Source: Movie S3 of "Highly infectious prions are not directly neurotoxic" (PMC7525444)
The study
The authors apply prion-infected mouse brain homogenate, uninfected brain homogenate, or highly purified infectious prions of the mouse-adapted RML strain to cultured primary mouse neurons, and measure neurite length, neurite fragmentation and dendritic spine density to test which preparations are toxic.

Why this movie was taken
It belongs to the live-imaging neurite assay. Cortico-hippocampal neurons from embryonic day 17 FVB mice, 10 days in culture, were filmed for about 20 h as a baseline; then purified RML prions diluted in tissue culture medium (10^6.7 infectious units/ml) were added. The frames carry no treatment label; the movie is identified by its file number. Single panel, phase contrast, 20× objective, IncuCyte S3 inside an incubator; no fluorescent marker. One image every 4 h; the printed clock runs from 0d 0h to 3d 20h (92 h), so addition falls near 0d 20h. Scale bar 100 µm.

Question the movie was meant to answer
How do the neurites and neuronal cell bodies look before and after purified prions are added, and does anything change over the following three days?

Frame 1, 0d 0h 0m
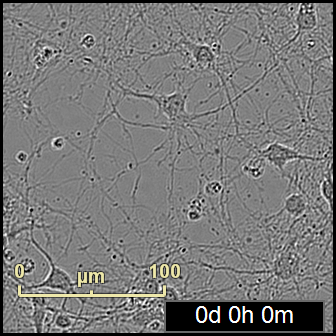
These embryonic cortico-hippocampal neurons have spent ten days wiring themselves into a network. Each cell body supports tapering dendrites and a long, thin axon, in which microtubules carry motor-driven cargo and ATP-dependent ion pumps hold the volume steady. A neurite that loses transport, energy or calcium control typically beads, then breaks up, often before its cell body dies, so continuous neurites are a sensitive sign of health. The neurons normally display PrP^C on their surface, the protein that prions convert to their own misfolded form; the experiment asks whether purified infectious prions alone can injure the cells within days.

At this pre-addition baseline the network is established and largely intact. Several angular or rounded somata remain attached and spread, some sending out thick processes that run unbroken for tens of micrometres, while finer neurites branch, cross and bundle across the open substrate. Phase contrast cannot separate axons from fine dendrites, and the denser granular areas probably include glia beneath the neurites. The culture already carries some loss: shrunken, refractile granular clusters look like dead cells or their remains, and a few thin neurites have dark swellings or short isolated stretches. Later damage must therefore exceed this background before it can be tied to prions.

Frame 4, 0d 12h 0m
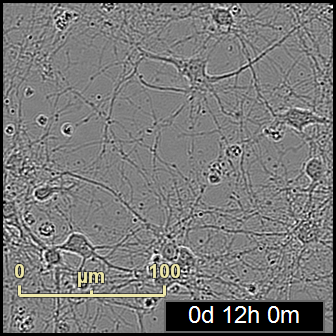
Before any prions are added, the network is remodelling rather than degenerating: the same neurons stay attached and spread while their neurites shift position. Once the drift of the field is discounted, the central neuron and its neighbours keep their places. The central neuron still holds its thick processes, now smoother and more sharply curved, and a long neurite running toward the lower cluster of somata stands out more continuously. Fine neurites probably bundled by adhesion, pulled into line by tension and cytoskeletal turnover, although a focus change could add contrast.

One elongated cell with a leading process crept roughly 15 µm along the edge of the network. Its soma advanced along a leading process whose far end hardly moved, as in a migrating young neuron, though a glial cell is possible. The angular neuron beside it kept its curved upward process, but that process thinned from a thick, dark strand to a faint, dotted trace, probably through retraction of material or unbundling. Most pre-existing dead-cell remnants persist, with no clear wave of new death. Individual neurites can therefore move or thin without prions, so toxicity would need to show as widespread fragmentation or soma loss.

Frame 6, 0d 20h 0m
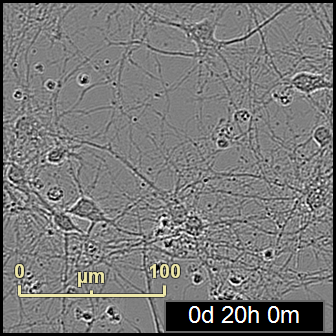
The network enters prion exposure still remodelling, with its main cells and long connections intact. The central neuron keeps its thick processes. Its lower one, which hooked upward at 12 h, now runs straighter and lines up with a neurite continuing roughly 25 µm past the crossing. Growth along that neurite, or tension pulling the two into line, could each explain this.

The angular neuron holds its place and shape, and the upward process that had thinned to a dotted trace is a continuous fine line again, so it was thinned or out of focus rather than severed. The rounded cell beside it has become spindle-shaped, which suggests renewed spreading and adhesion rather than death. The elongated cell I described as migrating has slowed to only about 4 µm in eight hours, and its process is shorter or harder to see.

The lower cluster of somata looks more granular, possibly from local loss, although the scale label hid part of it earlier. Since addition falls near this time point, these changes are best treated as baseline turnover, not a prion effect.

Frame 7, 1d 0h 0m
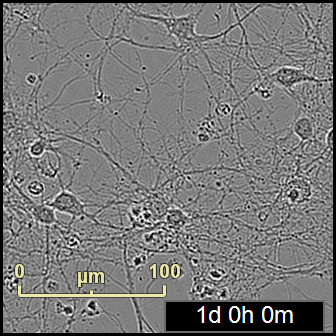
In the first frame after the probable time of addition, the network is holding together: its main somata stay attached and its long neurites continuous, with no widespread beading or fragmentation. The central neuron keeps its processes on both sides, and the bundles through and below the lower cluster still run unbroken. The field moved about 14 µm, no more than between baseline frames, so it carries no sign of the treatment. Loose remnants have changed place, probably carried by the medium, and one has lodged at a neurite crossing in the open area.

Changes are local. The formerly elongated migrating cell has rounded up, and a thin-walled, vacuolated body about 15 µm wide now hangs beside it over ground that was nearly bare four hours ago, perhaps its ballooned process or a second cell moving in. The spindle-shaped cell has drawn up against the angular neuron, so its spreading was reversible. A soma at the right edge of the network now has a dark, compact spot, either early condensation or debris resting on it. Four hours is probably too short for prion conversion to injure neurons, so ordinary turnover is likelier.

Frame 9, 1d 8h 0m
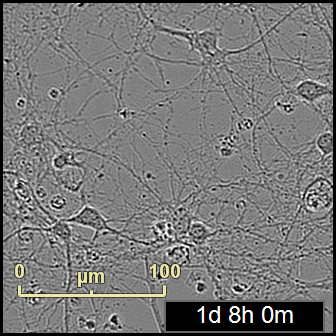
Twelve hours after the probable addition, most neurons are still maintaining their connections, and the clearest changes are confined to two cells. At the right edge of the network, the soma with the dark spot was still spread at 1d 4h. Within the next four hours it became a sharply outlined, rounded body, roughly 18 µm across and full of coarse granules or vacuoles, with the dark spot still inside. That suggests lost adhesion and probably early death, although a glial cell rounding up around engulfed debris could look similar and would explain the persistent spot.

Left of the angular neuron, a soma that was smooth and bright-edged at 0d 20h has come back into view as a vacuolated body with a dense dark fragment, so it probably died while out of the field. The lower cluster's lower granular body has become more compact, while the soma beside it keeps a clear outline and its neurite. The angular neuron's thick process toward the cluster remains continuous, and its neighbour has become multipolar again. Two abnormal somata beside intact neurites fit background turnover better than a spreading toxic response, though a single field cannot exclude an early effect.

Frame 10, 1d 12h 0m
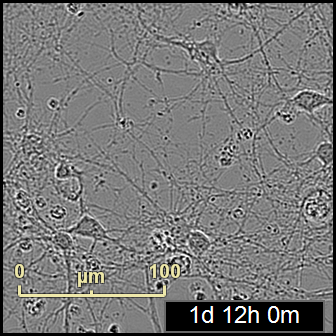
Sixteen hours after the probable addition, the neurons still hold their network together, and remodelling remains more evident than degeneration. After discounting a field shift of about 7 µm, the main somata keep their places. Neurites crossing the open central area are as numerous as before, with a long diagonal connection toward the lower cluster now clearer. Below the cluster, a bundle runs diagonally past the soma and a smooth arc borders the bare patch, probably reflecting adhesion between neurites.

The central neuron is the one to watch: its soma and left-hand process look more granular and less sharply defined, while its right-hand process stays continuous. The angular neuron's process toward the cluster is also fainter. Early cytoskeletal change, thinning or a focus difference could explain both.

The rounded granular cell at the right edge persists without visibly breaking up, so its death is less certain than I suggested. Neighbouring neurites remain, giving no sign of spreading toxicity.

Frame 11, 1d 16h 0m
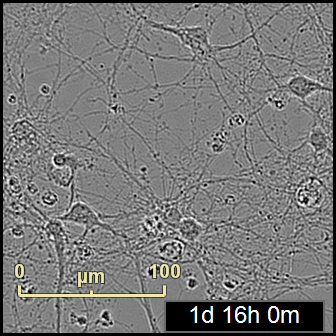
Twenty hours after the probable addition, the neurons are still rebuilding their connections, and two possible warning signs have reversed. The central neuron's left-hand process is again sharply outlined and continuous, and the angular neuron's process toward the lower cluster is dark, unbroken and meets a descending bundle. Their earlier faintness was therefore probably a focus effect or transient remodelling, not the start of degeneration. The angular neuron's neighbour has elongated along a thick downward process, probably through renewed adhesion and neurite bundling.

With the scale label no longer over it, the lower cluster's granular body appears as an oval, vacuole-rich structure within a tapered outline, so my reading of a shrinking remnant is doubtful; it could be a stressed cell or a glial cell holding engulfed debris. Above the angular neuron, the small cell that migrated during the baseline and then rounded has shrunk into a compact, bright-rimmed ring beside its vacuolated partner, with granules scattered next to it; it is possibly dying. The right-edge rounded cell persists. Long neurites remain continuous, with no widespread fragmentation after the field shift is discounted.

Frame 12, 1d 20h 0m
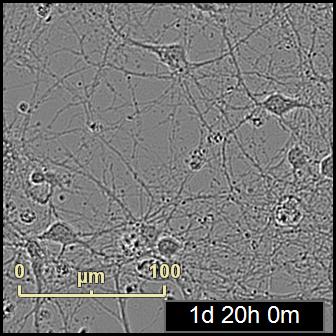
Twenty-four hours after the probable addition, the neurons still hold the network together, with continuous long connections and no widespread fragmentation. After discounting a field shift of about 20 µm, the central neuron keeps its soma and its processes on both sides. The long diagonal neurites converging above the lower cluster are clearer and more strand-like, probably through adhesion and tension, though focus could contribute.

Changes remain local. The angular neuron's thick process toward the cluster is thinner and uneven, with darker stretches, while its upper branch to the cluster is more distinct. That could be early varicosity formation, or cargo and crossing neurites, and the same process has faded and recovered before. In the cluster, the small soma has become rounder with a bright rim, suggesting weaker adhesion and possible stress, but not yet death.

The ring-like body above the angular neuron and the rounded right-edge cell both persist, so neither has visibly completed a death programme. A day's exposure has produced no change clearly beyond baseline turnover.

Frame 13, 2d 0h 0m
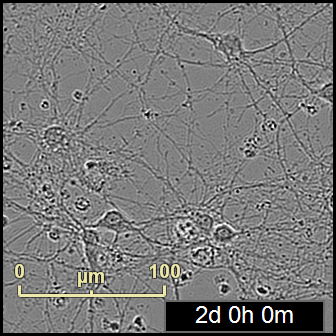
Twenty-eight hours after the probable addition, one small cell has probably died while the neurons around it keep their network. Above the angular neuron, the compact ring-like cell collapsed within four hours into a dense, dark speck. Its vacuolated partner lost its smooth outline, and a fan of granules roughly 20 µm long now spreads from it toward the open area. Such condensation fits death with a shrunken nucleus, though phase contrast cannot show the nucleus directly.

Two warning signs have eased. The cluster's small rounded soma has become teardrop-shaped, with a clear nucleus and a tapering process, so it has probably re-adhered rather than begun to die. The angular neuron's lower process toward the cluster is again dark and continuous, which argues against early varicosities, though focus could contribute.

The central neuron's soma and left-hand process are again granular and poorly outlined, as at 1d 12h. Because they recovered then, this is not yet evidence of injury. A field shift of about 40 µm has carried the right-edge rounded cell out of view, leaving its fate unknown. Long neurites show no widespread fragmentation.

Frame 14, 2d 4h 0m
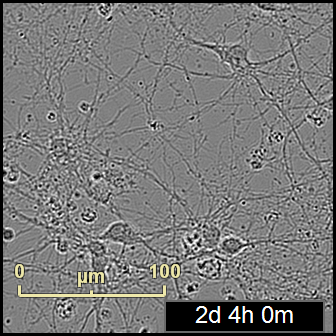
Thirty-two hours after the probable addition, the neurons are still maintaining their network. The central neuron's soma is again clearly outlined and its left-hand process dark and continuous, so this second granular episode also reversed, favouring focus or brief remodelling over injury.

In the lower cluster, the teardrop-shaped soma has stretched into a spindle drawn toward its outgoing process, which runs dark and unbroken, supporting re-adhesion. The diagonal neurites above it form a thicker strand, and a neurite now stands out crossing the angular neuron's upper branch. Bundling, sideways movement, growth or focus could reveal it.

The angular neuron's nucleus and left-hand process are less distinct, but its process toward the cluster remains continuous. Farther left, a rounded, vacuole-rich soma has lost its clear outline; flattening, focus or early breakdown are possible. The small cell that collapsed four hours ago is still a dense, dark speck beside its scattered granules and has not recovered its ring, which supports death. The cluster's granular bodies persist, with no widespread beading or fragmentation.

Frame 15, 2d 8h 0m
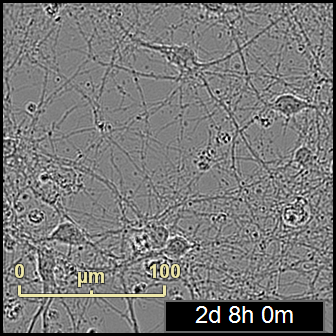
Thirty-six hours after the probable addition, the neurons still sustain a continuous network. The field shifted back by about 37 µm, returning the right-edge rounded cell to view at its former site, with the same dark spot. It is still round and full of coarse granules about a day after it rounded, so it has not broken up, and long neurites nearby remain unbroken. The neuron farther up that side, at the same place since the start of the movie, is also back in view with a clear soma and tapering processes, so it has survived its first day and a half with prions.

The angular neuron has changed from a dome to a triangle, with its apex meeting a taut, straight strand, probably because adhesion and tension pull on its cortex. The lower cluster's spindle-shaped soma is broader, and its outgoing process, continuous four hours ago, fades shortly past a dark swelling. Retraction, local thinning or focus could explain that, so it is worth following. The central neuron's soma is granular for a third time, but its processes remain dark and continuous. There is still no widespread fragmentation.

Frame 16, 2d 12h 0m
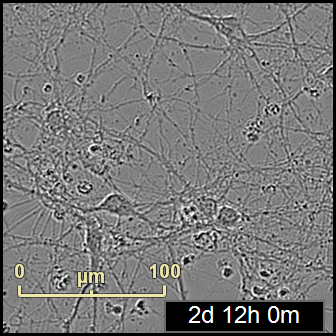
Forty hours after the probable addition, the neurons still maintain their network, and last frame's main warning sign has eased. In the lower cluster, a dark, thin neurite is again traceable beyond the swellings at the tip of the soma's outgoing process, so local thinning or focus explains the earlier fading better than retraction. The soma itself is rounder and its nucleus less distinct, a shape change it has reversed before.

The angular neuron has relaxed from a triangle into a low dome drawn out along its side processes, probably as tension on its apex eased. The strand rising from the cluster away from the angular neuron is fainter, through loosened bundling or focus.

A field shift of about 40 µm has removed the right-edge rounded cell and uncovered the cluster's vacuole-rich body, which remains intact. The bare patch's far border is beaded, and was already granular where visible before; whether it is fragmenting neurites or a glial edge with debris is unclear. Long neurites elsewhere remain continuous.

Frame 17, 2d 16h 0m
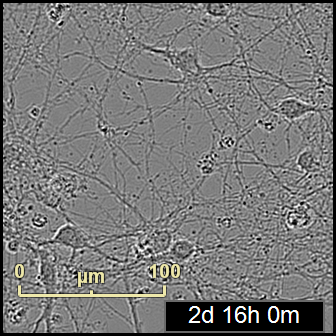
Forty-four hours after the probable addition, the neurons are still adjusting their shape and connections without dismantling them. Once a field shift of about 39 µm is discounted, the angular neuron has drawn up from a low dome into a more compact body with a sharper apex, probably as tension from attached neurites changed again. Its upper branch to the lower cluster is now a darker, nearly continuous strand, through bundling or better focus. Above it, the dense speck left by the small dead cell has gone, leaving a coarse granular patch; it was probably dispersed, detached or engulfed, but no engulfing cell can be identified.

In the cluster, the rounded soma has regained a distinct nucleus, and its outgoing process can be followed past the swellings at its tip, further evidence against retraction. The central neuron's soma looks broader and better outlined, with dark processes on both sides.

The right-edge rounded cell is back in view, still coarse-granular but not dispersed, and the neuron above it keeps a clear soma and tapering processes. Labels hide the cluster's vacuole-rich body and much of the bare patch's beaded border. Long neurites elsewhere remain continuous, with no widespread fragmentation.

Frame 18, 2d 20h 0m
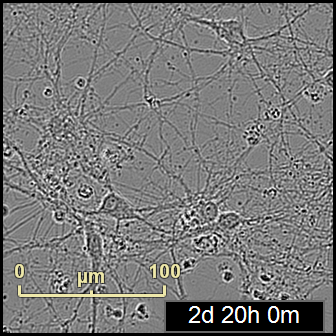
Forty-eight hours after the probable addition, the neurons still hold their network together, remodelling locally without a general loss of connections. After a field shift of about 38 µm is discounted, the angular neuron keeps its apex and shows a clearer nucleus. Its lower process still reaches the lower cluster, and its side branch now meets it at a sharp bend, probably through altered tension. In the cluster, the smaller soma is flatter, but its outgoing process runs dark and continuous well past the swellings, so that neurite has probably been maintained.

One strand deserves watching: the long diagonal bundle above the cluster, smooth four hours ago, is now thinner and uneven, through loosened bundling, focus or early beading. The central neuron's soma is granular again, with its main processes intact. Left of the angular neuron, the soma that lost its outline at 2d 4h, partly traceable at 2d 12h, is back in view as scattered granules, so it has probably broken down. The vacuole-rich body, visible again, has not broken up. Remnants lie along the bare patch's beaded border, but labels hid much of it last frame, so they cannot be called new deaths.

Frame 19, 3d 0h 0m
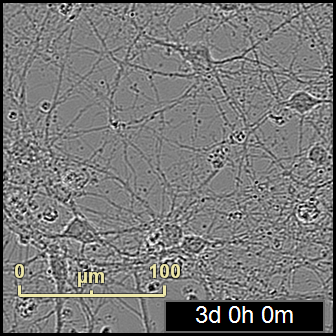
Fifty-two hours after the probable addition, the neurons are still maintaining their main connections, with changes confined to individual cells. After discounting a field shift of about 30 µm, the angular neuron has a broader triangular outline, and both its branches to the lower cluster are dark and continuous, so tension and adhesion are probably still reshaping an intact cell. The central neuron keeps its main processes, the right-hand one especially smooth.

In the cluster, the larger soma has lost its distinct nucleus and looks granular, while the smaller one is darker and more angular. Its outgoing process is again interrupted by dark segments. Focus or early beading could explain these changes, but similar ones have reversed before. The diagonal bundle above remains uneven without breaking apart.

The right-edge rounded cell is back in view, still undispersed nearly two days after rounding, below a well-outlined, process-bearing neuron. The granular remnant touching that neuron has sat there unchanged in place since the baseline, so it is old debris that nothing has cleared. Widespread fragmentation is still absent.

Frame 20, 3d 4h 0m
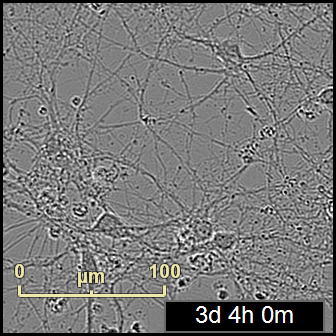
Fifty-six hours after the probable addition, the neurons are still maintaining their network, and the uneven diagonal bundle above the lower cluster is again dark and mostly continuous. That favours loosening or focus over beading. After a field shift of about 21 µm is discounted, the angular neuron keeps its sharp apex and its upper branch to the cluster, but its lower branch has become patchy. Loosened bundling, early beading or focus could explain this, and that branch has recovered before.

In the cluster, the smaller soma is smoother and rounder, with a thin neurite still traceable from it; the larger remains granular. The vacuole-rich body is visible again and intact. A short, dark spindle now lies on or beside one of the neurites descending from the central neuron, possibly a varicosity or debris. The right-edge rounded cell has mostly left the field. There is no widespread fragmentation.

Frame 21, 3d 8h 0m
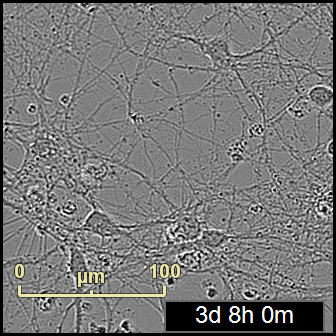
Sixty hours after the probable addition, the neurons are still maintaining and reshaping their connections, without a general breakdown. After a field shift of about 8 µm is discounted, the angular neuron keeps its sharp apex, and its upper branch to the lower cluster is darker and smoother, probably through bundling or tension. Its lower branch remains patchy. The diagonal bundle above the cluster is uneven again midway, but still traceable to the cluster.

The dark spindle beside the central neuron's descending neurites has gone, leaving them unbroken, so it was probably mobile debris or a transient swelling.

In the cluster, the larger soma has become more coarsely granular, with dark, curved inclusions, for a third frame without a clear nucleus. Vacuolation, early degeneration, or focus on overlying material could explain this. The smaller soma is less distinct, yet its outgoing neurite is dark and continuous, arguing against loss of its cytoskeleton. The probable right-edge rounded cell has returned to view, still undispersed.

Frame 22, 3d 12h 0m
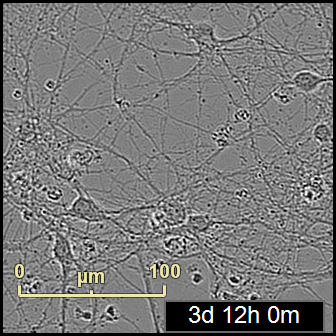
Sixty-four hours after the probable addition, the neurons are still maintaining their network, and the main warning sign in the lower cluster has eased. After a field shift of about 15 µm is discounted, the larger soma has lost its dark, curved inclusions and shows finer granules within a rounded outline. This favours focus or overlying material over progressive vacuolation, although its nucleus is still unclear. The smaller soma has a sharper edge and a visible nucleus again, and its outgoing neurite remains dark and traceable, though slightly uneven.

The angular neuron's lower branch, patchy for two frames, is again a mostly continuous line. Neurites fanning from the cluster past the bare patch stand out as longer strands, probably through bundling or better focus. The neuron above the right-edge rounded cell still has a plump, sharply outlined soma and a dark process.

The vacuole-rich body persists. The right-edge rounded cell keeps its place and dark spot, but its smooth rim looks more ragged, so it may be starting to break up. The bare patch's beaded border also remains, but it predates this interval, and there is no widespread fragmentation.

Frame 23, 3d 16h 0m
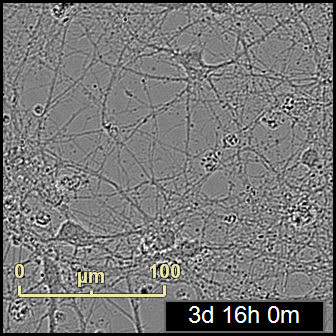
The neurons still hold their main network, but one established neuron has almost certainly died within four hours. After a field shift of about 19 µm is discounted, the well-outlined neuron above the right-edge rounded cell is gone, and a compact cluster of coarse granules lies within its former outline. Its dark process toward the field edge is no longer traceable. Such rapid soma collapse and process loss fit death, although detachment leaving debris behind could look similar. The older remnant beside it and the rounded soma just below it are unchanged, so the loss is local. The right-edge rounded cell is now a ragged granular mass.

Elsewhere the network strengthens: a fine, dotted neurite running straight down from the central neuron has darkened into a mostly continuous strand, through bundling or growth.

The angular neuron has become a broader triangle, its upper branch to the lower cluster straight and its lower branch patchy again. The cluster's smaller soma is granular and indistinct, and the strands fanning past the bare patch look dotted; early beading or poorer focus could explain both. One death amid largely continuous long neurites does not establish prion toxicity.

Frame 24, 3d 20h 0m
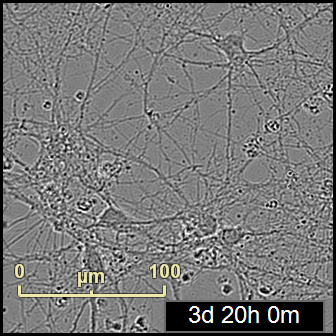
Seventy-two hours after the probable addition, the neurons still sustain a continuous network, and several warning signs have eased. After a field shift of about 31 µm is discounted, the central neuron keeps its processes, and the neurite descending straight from it is now dark and unbroken for about 40 µm, more likely a growing bundle than a degenerating one. The angular neuron has narrowed to a sharp apex meeting a strand, probably under tension; its upper branch is unbroken and its lower one still patchy. In the lower cluster, the smaller soma again has a crisp, rounded outline and a dark outgoing neurite, while the vacuole-rich body remains intact. Strands fanning past the bare patch look more linear, weakening the case for beading.

The coarse granules that replaced the right-hand neuron persist at the field edge, and the part of its site still in view shows no recovered soma, which supports death.

Over three days, neurites remodelled without widespread fragmentation, although several single cells were lost. This field therefore gives no clear sign of acute prion toxicity, though it cannot resolve spines or replace measurements and controls.

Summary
Cortico-hippocampal neurons keep their neurites through microtubules, transport and ATP supply; adhesion and cytoskeletal tension can reshape the network without breaking it. Most main somata and long neurites were present at 0d 0h, alongside existing dead-cell remnants. Until about 0d 20h, before exposure, processes bent, bundled and sometimes thinned.

After the probable addition, remodelling continued and a few single cells were lost. Between 1d 4h and 1d 8h one right-edge cell rounded and filled with coarse granules; it kept its place for over two days and looked ragged by 3d 16h. Above the angular neuron, a small cell that had migrated during the baseline rounded, collapsed to a dense speck at 2d 0h and had gone by 2d 16h. Two somata farther left broke down into granules, probably by 1d 8h and 2d 20h. At 3d 16h an established right-hand neuron was replaced by granules, almost certainly a death. The angular neuron alternated between dome and triangle, and the central neuron kept its main processes while its soma's granularity came and went. Faint or dotted neurites often became continuous again, so focus or brief remodelling explains many of them better than degeneration. By 3d 20h the long connections survived.

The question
Before addition, somata were mostly attached and long neurites continuous, with some debris and swellings. Over the next three days, neurites rearranged and scattered cells were lost, but no widespread fragmentation appeared; frames 1d 12h, 2d 8h, 3d 0h and 3d 20h show this. Compact dark granules rose about 1.7-fold from the baseline to the last day, partly with image contrast. The same count rose 2.6-fold in the study's movie of infectious brain homogenate, where neurites and somata were visibly lost, and 1.2- to 1.3-fold in two uninfected-homogenate movies, one of which also lost a rounded cell.

The field therefore lies nearer the uninfected movies than the toxic one, in line with later work citing that highly purified prions are not directly neurotoxic [PMC9184462]. One field cannot say whether its modest excess of granules and deaths is chance. Drift, focus and labels interrupt the tracking of single cells; replicate fields, a medium-only control and measured neurites are needed, and spines and function are not visible here.

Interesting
First, strands across the open central area became thicker and darker, clear at 3d 0h and 3d 20h, without becoming fewer. One neurite below the central neuron went from dotted at 3d 12h to a dark line of about 40 µm at 3d 20h. I am fairly sure of the pattern, less of the cause. In olfactory axon cultures adhesion zips axons together and tension opposes it; blebbistatin stopped this coarsening without visibly changing tension [PMC5478281]. Blocking NCAM, or blebbistatin, with untreated cultures as controls, would test it here.

Second, coarse-granular or vacuole-rich bodies persisted for a day or more. They could be microglia or astrocytes holding engulfed debris, stressed neurons, or uncleared corpses. I am confident they persist, not of their identity. Iba1, GFAP and MAP2 staining with propidium iodide and a lysosomal dye would separate these.

Third, cell losses clustered left of the angular neuron, and that zone became more granular. This could be local degeneration spreading between neighbours, a crowded patch with ordinary turnover, or glial accumulation. I am fairly confident of the small cell's collapse at 2d 0h and less so of the two somata, which left the field between views. Drift-corrected, multi-focus imaging with live-dead markers, in treated and mock wells, would test it.

